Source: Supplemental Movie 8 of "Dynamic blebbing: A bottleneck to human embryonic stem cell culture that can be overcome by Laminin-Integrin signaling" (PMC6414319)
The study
The authors film freshly dissociated and replated human embryonic stem cells, and some other cell types, to study blebbing (rounded protrusions of the plasma membrane) and attachment to the dish. They test cytoskeletal drugs, different coating matrices, and interference with integrin and focal adhesion kinase.

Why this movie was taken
It belongs to the comparison of coating matrices. According to the text it shows Riv9 induced pluripotent stem cells on recombinant human laminin-521; the file's own caption gives only the movie number, and no cell or matrix label is printed in the frames. Single panel, phase contrast, 10x objective, no fluorescent marker, in a BioStation IM incubator microscope. The printed clock runs from 0 h to 12 h over 361 rounds, so about 2 min per round; many frames in the file are repeats. A 10 µm scale bar is at lower left.

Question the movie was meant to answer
After plating on laminin-521, do the cells bleb, do they attach to the dish, and if so when and for how long?

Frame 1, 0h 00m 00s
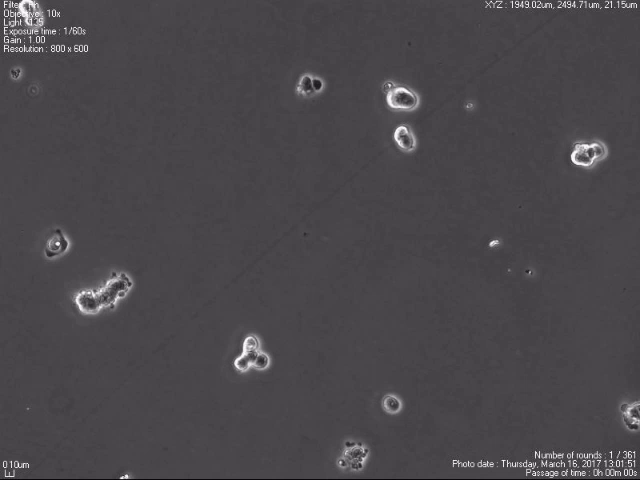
These are human induced pluripotent stem cells, normally an epithelium-like sheet held together by E-cadherin junctions and anchored to matrix by integrins. In other work on human pluripotent cells, dissociation removes the cadherin contacts and drives Rho/ROCK to overactivate myosin II. The contracting cortex then raises internal pressure, and the membrane balloons out wherever it detaches from the cortex or the cortex ruptures. Actin normally reassembles under each bleb and pulls it back, but sustained blebbing can end in apoptosis. Laminin-521 offers a counter-signal: it binds mainly integrin α6β1 [PMC4540119], which can act through FAK and Src to support adhesion, spreading and survival. The movie asks whether that contact forms, and how long blebbing lasts.

At clock zero most cells are still round and thick, with the bright phase halos of cells that have barely spread, sitting singly or in small clumps; the elongated group at left is long enough to hold several cells. Several already carry knobby outlines, notably that group and the cell at the lower edge, consistent with blebbing, although one still cannot separate cycling blebs from apoptotic fragments. Others are smooth. One cell above the elongated group has low, dark, pointed margins, so it has probably begun to grip the laminin.

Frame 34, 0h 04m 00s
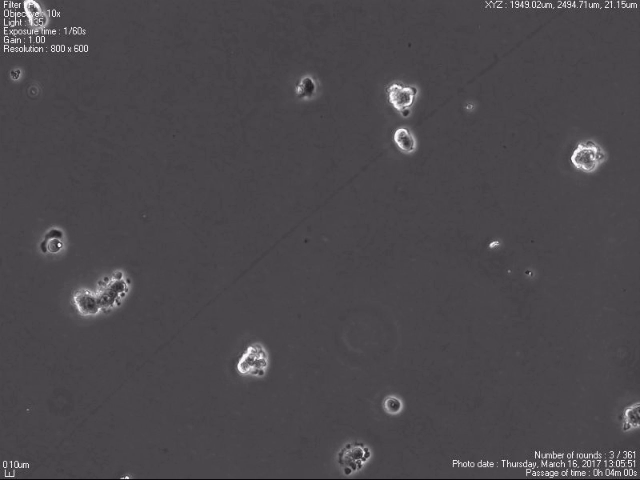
Blebbing is active and fast: within four minutes several outlines are remade. The smooth upper cell is now lobed with a dark knob at its lower edge, the cell at far right has become ruffled, and the smooth three-lobed group has turned into a compact, knobby mass. Its large lobes were either neighbouring cells drawn together or big blebs pulled back into one body. On the elongated group, knobs appear in new places, which favours live blebs over fixed apoptotic fragments. In other cells a bleb swells in 10–30 s and is pulled back over 1–2 min [PMC4632591]. The file shows one image every four minutes, so a whole cycle or two can fall unseen between images. The likely driver is myosin II squeezing a cortex that keeps detaching and reassembling.

Two cells, below the upper one and near the lower edge, stay smooth, so the response is uneven. The left cell's pointed margins have become rounded lobes on one side, so my earlier reading of grip was premature. No cell has clearly spread yet.

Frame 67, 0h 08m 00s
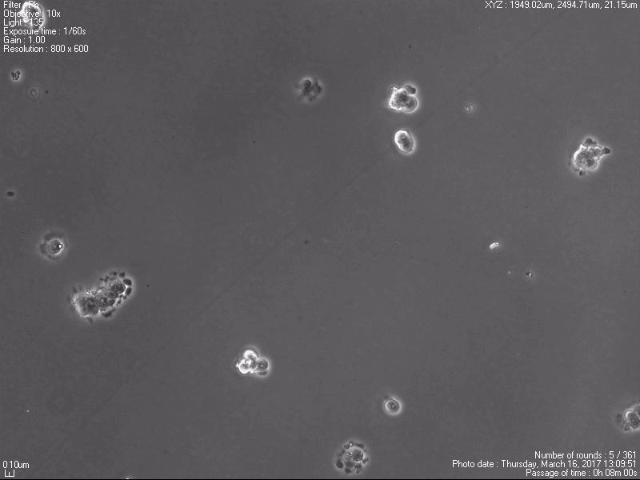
Blebbing continues and the cells keep moving its sites around, as expected if cortex weakened in one place is repaired while myosin-driven pressure finds another weak spot. The upper cell has withdrawn the knob on its lower edge and now carries a broad rounded lobe on one side and a dark knob at the top. The far-right cell has pushed out distinct knobs at its top and outer side. Loss of an old knob alongside new ones argues for working actin repair rather than apoptotic break-up, at least in the upper cell.

The three-lobed group has reopened into smooth round lobes, so its compaction was reversible; the lobes could still be cells or large blebs. On the elongated group, small projections now fringe the end that had fewer. The oval cell stays smooth.

The left cell's dark lobes have become a faint fringe, and the upper-left cell looks paler, but the background and focus shifted too, so this does not establish spreading. Firm attachment is still unproven.

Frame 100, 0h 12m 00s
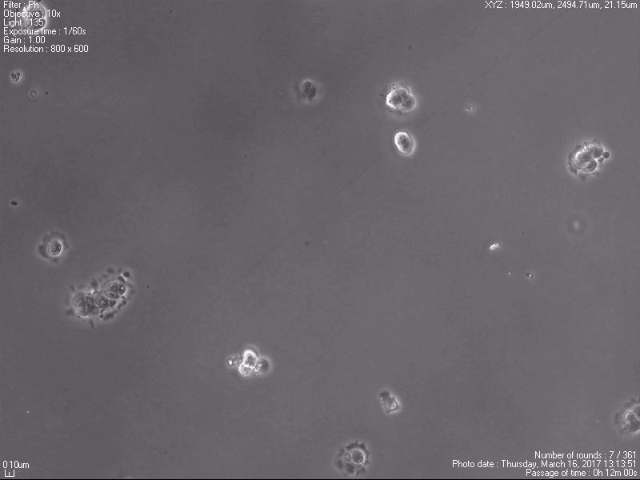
Surface activity has now recruited a cell that had been quiet: the small round cell near the lower edge, only faintly capped at 8 min, has become angular and pushed out a dark knob at its top. Its earlier smoothness was therefore not lasting resistance. Its cortex has probably given way under myosin tension, although such a low, dark cap could also be a first flat protrusion. The oval cell is left as the clearest smooth holdout. The upper cell has withdrawn its dark top knob, and the far-right cell has lost its top one while keeping a small outer knob, so retraction still works. The three-lobed group has a new small lobe at one side, either a bleb or a shed fragment.

The lower-edge cell, the left cell and the elongated group now carry low, dark fringes around much of their margins. The group's halo has weakened too, but the whole field has lost contrast, so the fringes are the better evidence. They could be blebs or early protrusions touching laminin, where integrins might engage, but they have not merged into a spread lamella, so attachment remains unproven.

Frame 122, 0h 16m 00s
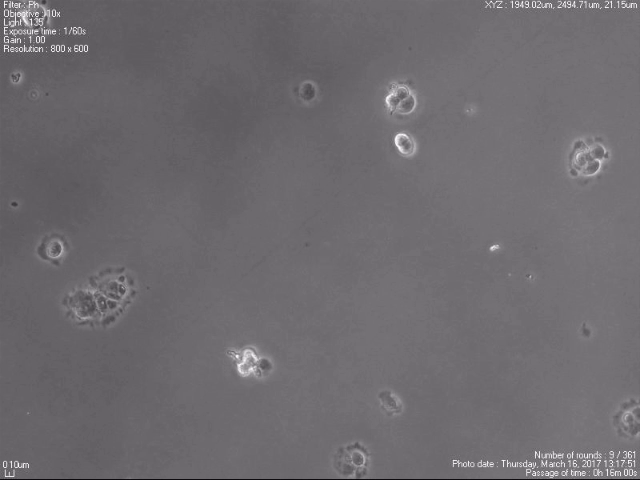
The elongated group is beginning to spread on the laminin while its edge keeps blebbing. Its isolated knobs have given way to a nearly continuous border of low, dark patches, set off from the cell bodies by a thin pale zone. Boundaries between cells inside the group are also clearer, as expected if the mass is flattening. Integrin engagement probably lets actin-driven protrusion hold ground that blebs alone would lose, but the patches could be ruffles or flattened blebs.

The small cell near the lower edge has lost most of its bright halo and gained a low, scalloped margin. Its dark top knob has not been withdrawn but has broadened into a low lobe, so that protrusion has lasted longer than a bleb usually does and may already be touching the laminin. The far-right cell has shrunk its outer knob yet pushed out a new round one on the opposite side, beside low marginal patches, so blebbing and early spreading overlap there too.

The oval cell remains smooth and bright, which argues against a focus change. The three-lobed group also stays bright, and its small side lobe is now a crooked projection, so it has not visibly spread.

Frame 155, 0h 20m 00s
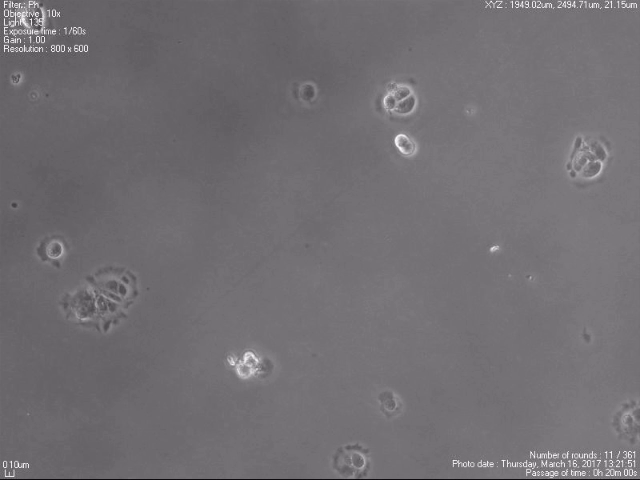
Spreading is advancing in the elongated group as its rim becomes more continuous. At its upper end, the scattered patches have joined into an arc farther from the cell bodies, with a wider thin zone behind it, while tapered projections point outward along the lower side. Rounded blebs seldom taper this way, so actin-driven protrusions held by integrin contacts with laminin are probably taking over. The cell at the lower edge has a similar, more continuous scalloped border. The far-right cell has lost its outer knob and laid down a long, low strip along one margin, but two round knobs remain beside that strip, so both kinds of protrusion work side by side.

The upper "cell" has pulled in its jagged side and become rounder, with straight internal boundaries; it is probably a small cluster, so some lobes I called blebs may have been cells. In the three-lobed group, the dark lobe has become diffuse and ragged, possibly starting to flatten, while its bright lobes stay rounded and its crooked projection has shortened into a knob. The oval cell remains smooth and unspread, so attachment is uneven.

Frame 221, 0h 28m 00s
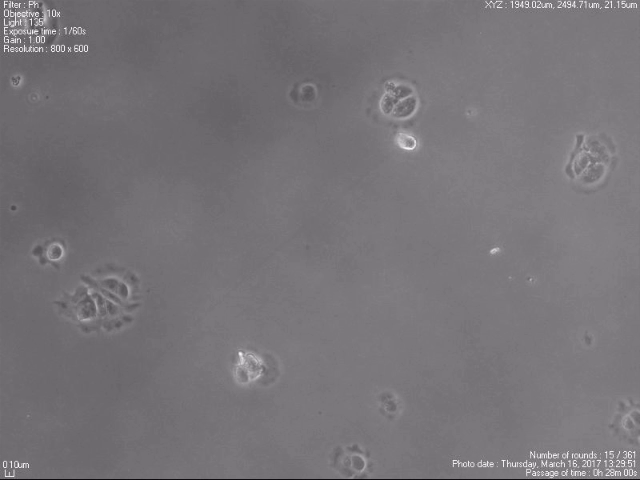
Spreading has now reached the three-lobed group, one of the last to stay rounded. Between 20 and 24 minutes it drew in its crooked side projection and its bright lobes gathered into one mass. By 28 minutes the ragged dark lobe has widened into a thin, rounded fan. A bleb would normally have retracted by now, so this side is probably held by integrins on laminin while actin pushes its edge outward; the brighter side remains thick.

The far-right group has joined its separate marginal patches into a long strip ending in a blunt arm, with a wider thin border opposite. The upper cluster has broadened and gained a faint fringe, while the elongated group extends longer tapered projections. The left cell keeps a tall, bright body but reaches farther out on one side with dark lobes, perhaps blebs.

The oval cell held its waisted shape until 24 minutes, then lost the waist and became hazy at one end. It may be starting to deform or simply rolling, so its attachment is unproven.

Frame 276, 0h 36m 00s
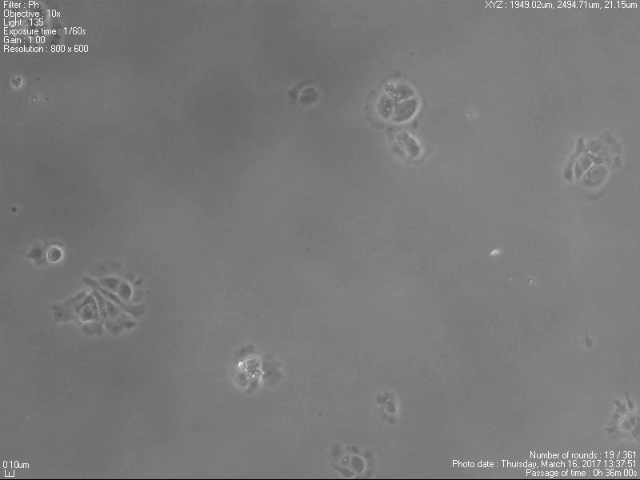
The last smooth holdout, the oval cell, has now flattened onto the laminin. Between 28 and 32 minutes it lost its bright halo and became scalloped, and by 36 minutes it covers more area, with low lobes on one side. Its rim brightness falls by more than half in eight minutes while the left cell keeps its bright rim, so the slow loss of contrast across the field does not explain this. The oval cell's earlier deformation was therefore probably the start of attachment rather than rolling. No prolonged blebbing came first, although a bout shorter than the four minutes between images could have been missed, so sustained blebbing seems unnecessary for attachment here.

The three-lobed group extends new dark lobes from two further sides while its first fan turns ragged, so its edge is still unstable. In the elongated group, tapered projections at one end have merged into a broad, toothed sheet, probably as branched actin fills between integrin-held points. The left cell has withdrawn its lower lobes, keeping one side patch below a still-rounded body, and is now the clearest laggard.

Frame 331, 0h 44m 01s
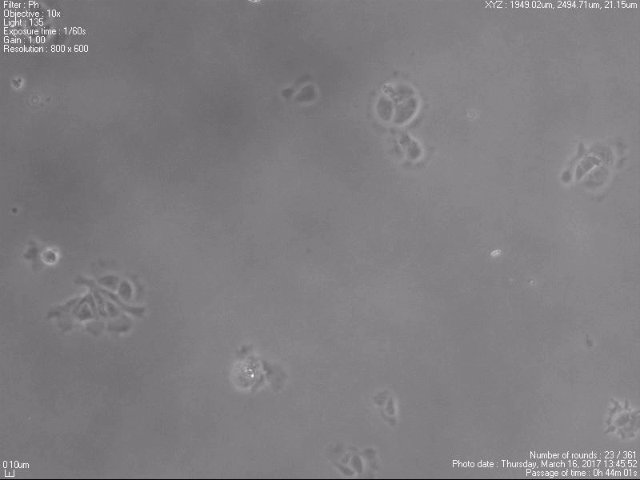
The cells are swapping small, unstable edge protrusions for broader, longer-lasting ones, as expected when integrin contacts with laminin hold the membrane while branched actin fills in behind. Along the elongated group's lower side, dark ragged patches still present at 40 minutes have become wide, smooth-edged lobes by 44, too broad and flat for ordinary blebs, so they are probably lamellipodia. Its toothed sheet has meanwhile resolved into a pointed arm and a separate lobe.

The left cell, my laggard, is now engaging: its side patch has widened into a forked, lobed fan reaching farther out, and its still-round body has moved toward it. Actomyosin is probably pulling the body toward a gripped front.

Progress is not uniform. The far-right group has shortened its long strip into a rounded knob, so that edge was not firmly held. The three-lobed group keeps its fan but has lost its lower dark lobes, leaving a rounder margin there. Short-lived protrusions, perhaps including blebs, therefore still accompany attachment.

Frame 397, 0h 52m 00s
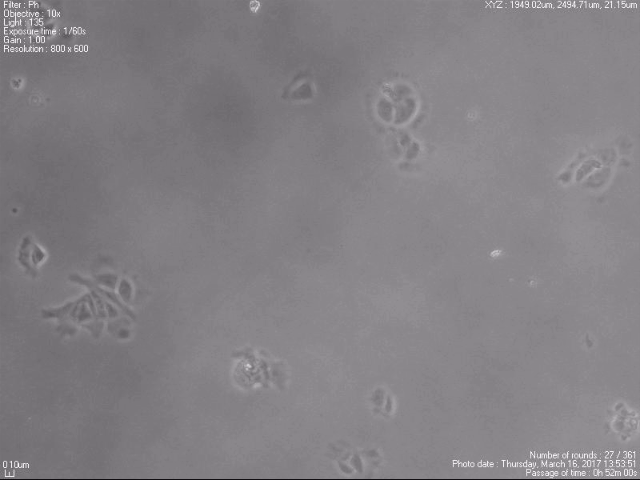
The left cell, the last clear laggard, has now spread. At 48 minutes its body was still round and bright beside a larger forked fan; by 52 the halo is mostly gone, the body is angular, and the fan has become a taller sheet continuous with it. A slow fan followed by collapse of the round body within four minutes suggests that integrin grip on laminin came first, then cortical tension relaxed enough for the body to flatten into the held edge.

Spread cells are still testing their edges. The elongated group keeps one forked arm but has drawn its opposite arm into a thin taper, probably because adhesions there gave way to myosin pull. The far-right group has turned its rounded knob into a broad-based wedge, so that edge may now be better held.

Attachment has not ended rounded protrusion everywhere: the cell in the lower right corner has exchanged its spiky rim for knobs along its top, probably renewed blebbing, though rounded ruffles would look similar.

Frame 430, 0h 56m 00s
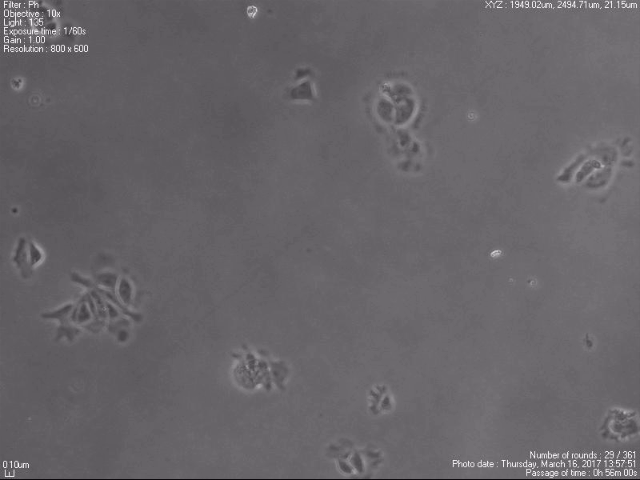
The attached cells keep breaking up and rebuilding their edges, so grip on laminin has not yet produced stable margins. The small cell near the lower edge, which flattened early, has exchanged a fairly smooth outline for several short dark lobes along one side. The far-right group, in contrast, has extended its wedge into a longer continuous bar along that margin, so that edge is holding. Actin is probably pushing out between sparse adhesions while myosin pulls the unheld stretches back. Contrast is sharper now, which exaggerates fine fringes but cannot create these new outlines.

The lower-right corner cell has replaced its top knobs with a ragged dark border around most of its margin. This resembles the elongated group's early spreading, so ruffling now seems likelier than the renewed blebbing I proposed.

Consolidation also continues: the left cell has smoothed its jagged sheet into a spindle-shaped outline. The oval cell now shows two separate bodies above its low lobes. It was therefore probably a pair of cells from the start, as its earlier waist suggested, and it has flattened right beside the upper cluster.

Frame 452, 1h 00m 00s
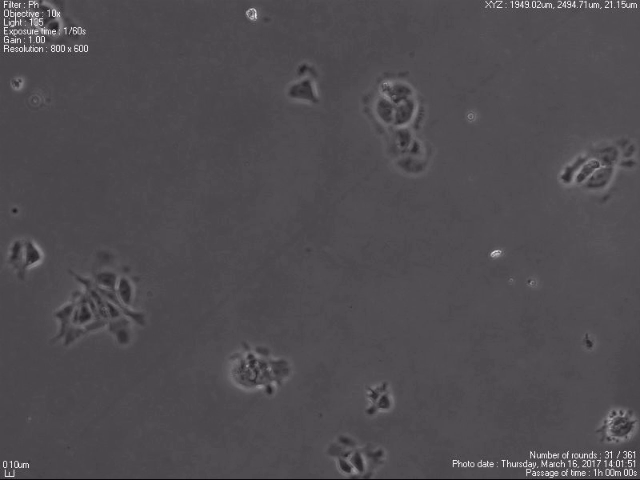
The attached cells are concentrating their grip at fewer points, while myosin probably pulls the membrane between them inward. The elongated group has withdrawn its long pointed arm, leaving inward-curving edges strung between sharp corners, and its blunt upper arm has thinned to a taper. This suggests that weak adhesions released while others held under load. Elsewhere protrusion is winning: the oval pair's scattered lower lobes have filled into one smooth, rounded fan, probably a lamellipodium backed by branched actin.

The lower-right corner cell is going the other way. Its ragged border has broken into separate dark knobs around a rounder, brighter body, with short spikes remaining on one side. That swings the reading back from the ruffling I favoured last time to renewed blebbing, perhaps after losing some adhesions. The three-lobed group also has a new dark knob underneath, so an hour after the start, rounded protrusions still coexist with attachment.

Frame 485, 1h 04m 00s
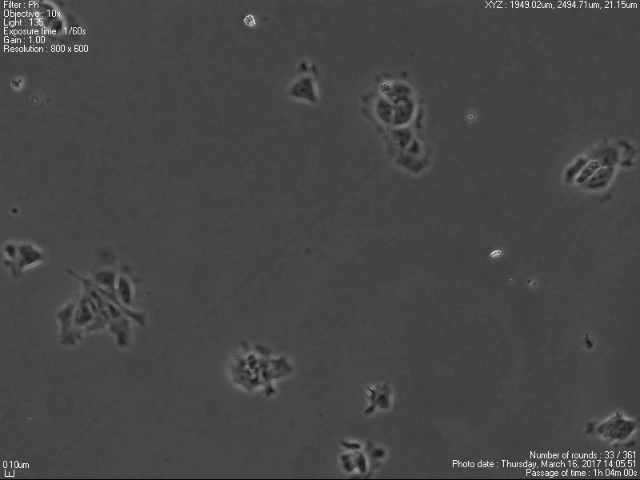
Renewed blebbing has given way to flattening in the lower-right corner cell. Four minutes ago it was round and ringed with dark knobs; now it has an angular, elongated body with a broad arm reaching to one side, and only low patches along its lower margin. A bleb rarely makes such a shape, so actin protrusion probably found integrin-held ground on laminin, spreading the cortical load. Its blebbing was therefore a reversible bout rather than a step toward death, and it has now swung between ruffled, knobby and spread states within about 12 minutes.

The three-lobed group is also flattening: its body has lost most of its remaining bright rim, and the lobe at one side has become pointed.

Other edges are giving way. The oval pair has contracted its smooth fan into a narrower, angular margin, the lower-edge cells have withdrawn their outer lobes on one side, and the left cell has grown two dark knobs, possibly blebs.

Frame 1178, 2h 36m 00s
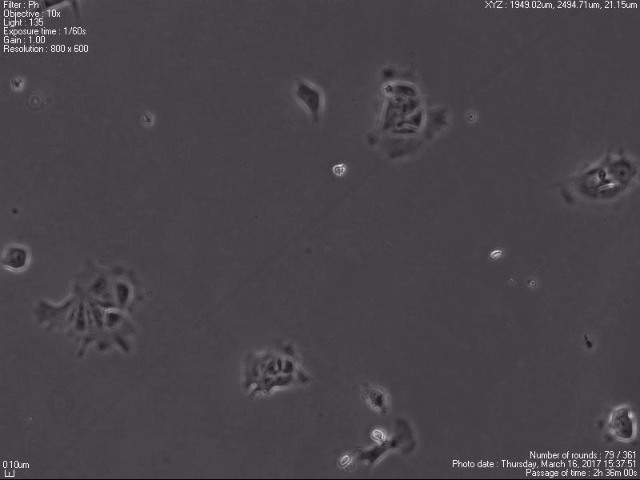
One attached cell enters mitosis while others are lost, so grip on laminin is still uneven between cells. The lower-right corner cell draws up from 1 h 40 min into a smooth bright sphere with fine remnants around it, as mitotic cells do when they loosen adhesions and stiffen their cortex. At 2 h 08 min it is two round lobes, at 2 h 12 min two touching spheres with knobs at the cleft, probably cytokinesis. By 2 h 20 min they have re-spread, but no seam separates them, so the daughters are either tightly joined or did not finish separating.

Among the lower-edge cells, one body rounds into a bright granular ball from 1 h 08 min and a second becomes a small bright oval by 1 h 52 min. Neither re-spreads, so both are probably dying or shed from cells already attached, while a remaining cell spreads a broad fan. A bright granular body also drifts past the single upper cell without settling.

The upper cluster draws its tail of two cells into its core within about 30 minutes, probably by actomyosin pulling through re-formed cadherin contacts, and then keeps broad thin fans. The left group rounds into a colony with fringes on most sides. The left-margin cell draws in compactly, and the single cell stays flat and smooth.

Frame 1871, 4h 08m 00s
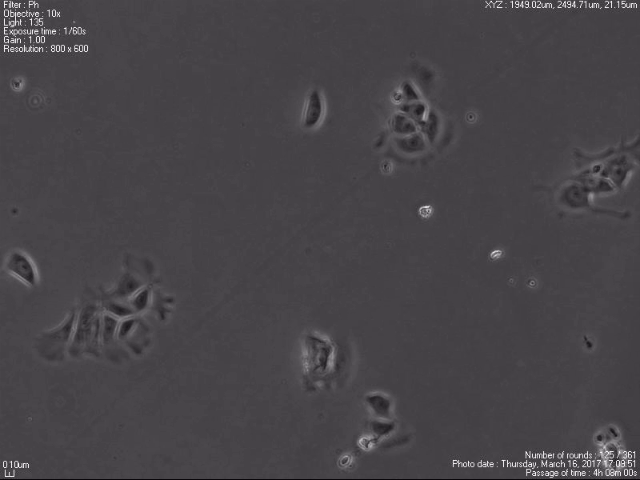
Most attached cells have moved from gaining grip to using it for migration and contact. The group left of the lower-edge cells shifts sideways by roughly its own width. A thin crescent fan appears on its advancing side by about 3 h 36 min and persists, so actin is probably pushing that front on laminin-bound integrins while myosin pulls the rear. In the left colony, seams between cells sharpen into straight lines meeting at three-way junctions, suggesting re-formed cadherin contacts under tension.

The cell above the lower-edge cell loses its knobs by 2 h 52 min, extends an arm, and by 4 h 08 min touches the cell below. The left-margin cell passes through compact, pointed and half-moon shapes without clear blebs, so it turns its adhesions over while staying attached.

The lower-right corner unit, re-spread after its apparent division, resumes blebbing by about 2 h 44 min and then alternates between angular spreading and clustered knobs. Blebbing thus recurs beyond four hours there, after a smooth spell of about an hour before and during mitosis. Its latest knobs could also be early apoptosis; renewed spreading would argue against that.

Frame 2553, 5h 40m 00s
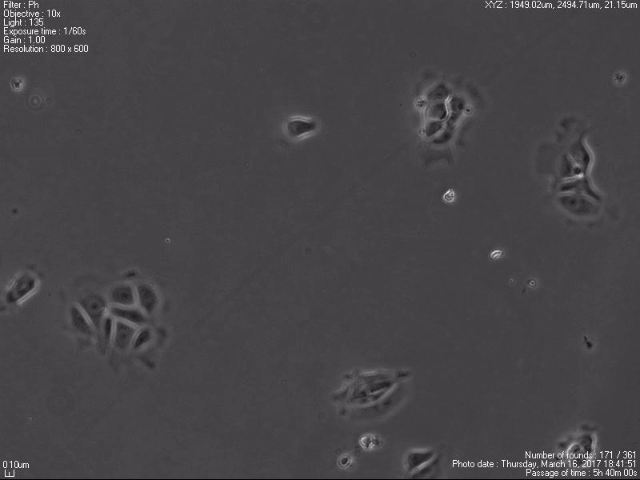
The groups are now tightening into small colonies, with cell contacts and matrix grip apparently sharing the load. The left colony withdraws its long tail by about 4 h 52 min and becomes rounder, its cells polygonal with crisp seams, which supports cadherin junctions under actomyosin tension. The far-right group loses its long arms and becomes polarised: its outer margin is drawn into a smooth, inward-curving edge, probably under contractile actin tension, while a broad thin fan holds the opposite side. The group above the lower-edge cells keeps migrating behind its persistent crescent fan.

The two lower-edge cells close up into a compact pair and crawl away from the bright round bodies, which stay behind unspread and are therefore probably dead cells or debris.

The lower-right corner cell re-spreads by 4 h 24 min, turns knobby, then spreads again by 5 h 08 min. That argues against early apoptosis at 4 h 08 min, although its edge still has not settled. The single cell beside the upper cluster changes from spindle to teardrop without visible blebs.

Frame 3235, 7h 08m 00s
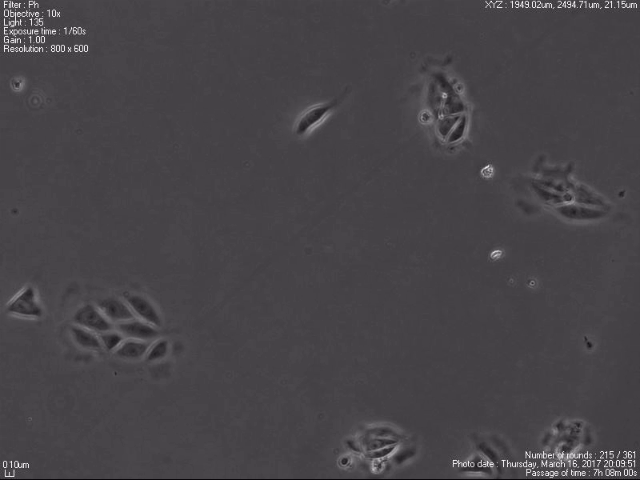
Most attached cells are now using laminin as a track, while junctions keep the groups together. The group above the lower-edge cells crawls toward its crescent-fan side, meets the bright bodies by about 6 h 24 min and turns ragged before compacting again, with one body pressed to its margin. The left colony keeps its cells but lengthens sideways as they slide along unbroken seams, as expected if cadherin junctions remodel under tension.

The far-right group loses its inward-curving margin, swings from upright to oblique and extends ragged protrusions from its upper side, so the polarity I described was temporary. The single cell beside the upper cluster goes from oval to polygon to long-tailed spindle without visible blebs, suggesting adhesions that turn over freely.

The lower-right corner cell still re-spreads briefly, into a tapered wedge at 6 h 00 to 6 h 04 min and a low spindle at about 6 h 28 min. From 6 h 32 min to the end it stays clustered with changing knobs. Repeated recovery of a spread shape favours live blebbing over apoptosis, although the long knobby spell leaves that open. The lower-edge pair meanwhile crawls along the field's edge toward it.

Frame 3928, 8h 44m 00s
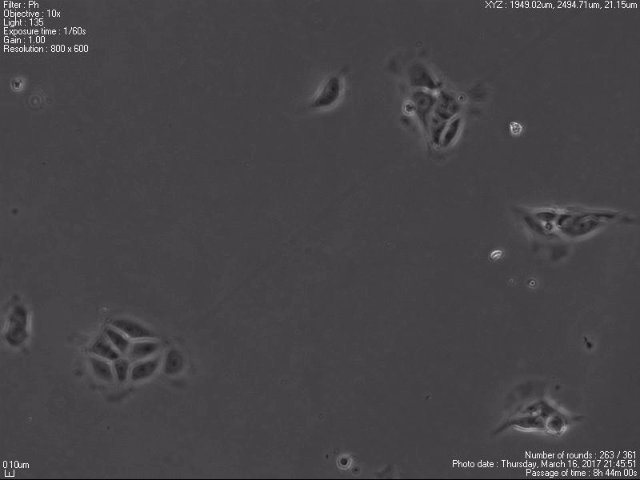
The long-blebbing lower-right corner cell has come into contact with the lower-edge pair, and together they now behave as one attached unit. The corner cell first kept swinging between states, stretching into a long tapered arm at 7 h 20 min and then turning knobby again, with knobs until about 8 h 08 min. The pair, crawling along the field's edge behind a thin fan, reached it between 8 h 12 and 8 h 20 min, and by 8 h 44 min the cells share a broad thin fan and two tapered arms. Contact may have calmed the cortex through new cadherin junctions, but the cell had also stopped blebbing for short spells on its own, and a round body remains in the unit, so it may be carried along rather than spread.

The left colony keeps its eight cells but shuffles them from rows into a compact wedge-like packing, while one at its edge becomes rounder and partly separated. The far-right group replaces its ragged upper protrusions with a taut, straight edge between pointed ends, probably actomyosin pulling between end adhesions. The upper cluster loosens as a cell advances behind a fan. The group near the bright bodies crawls out of view, leaving one behind unspread.

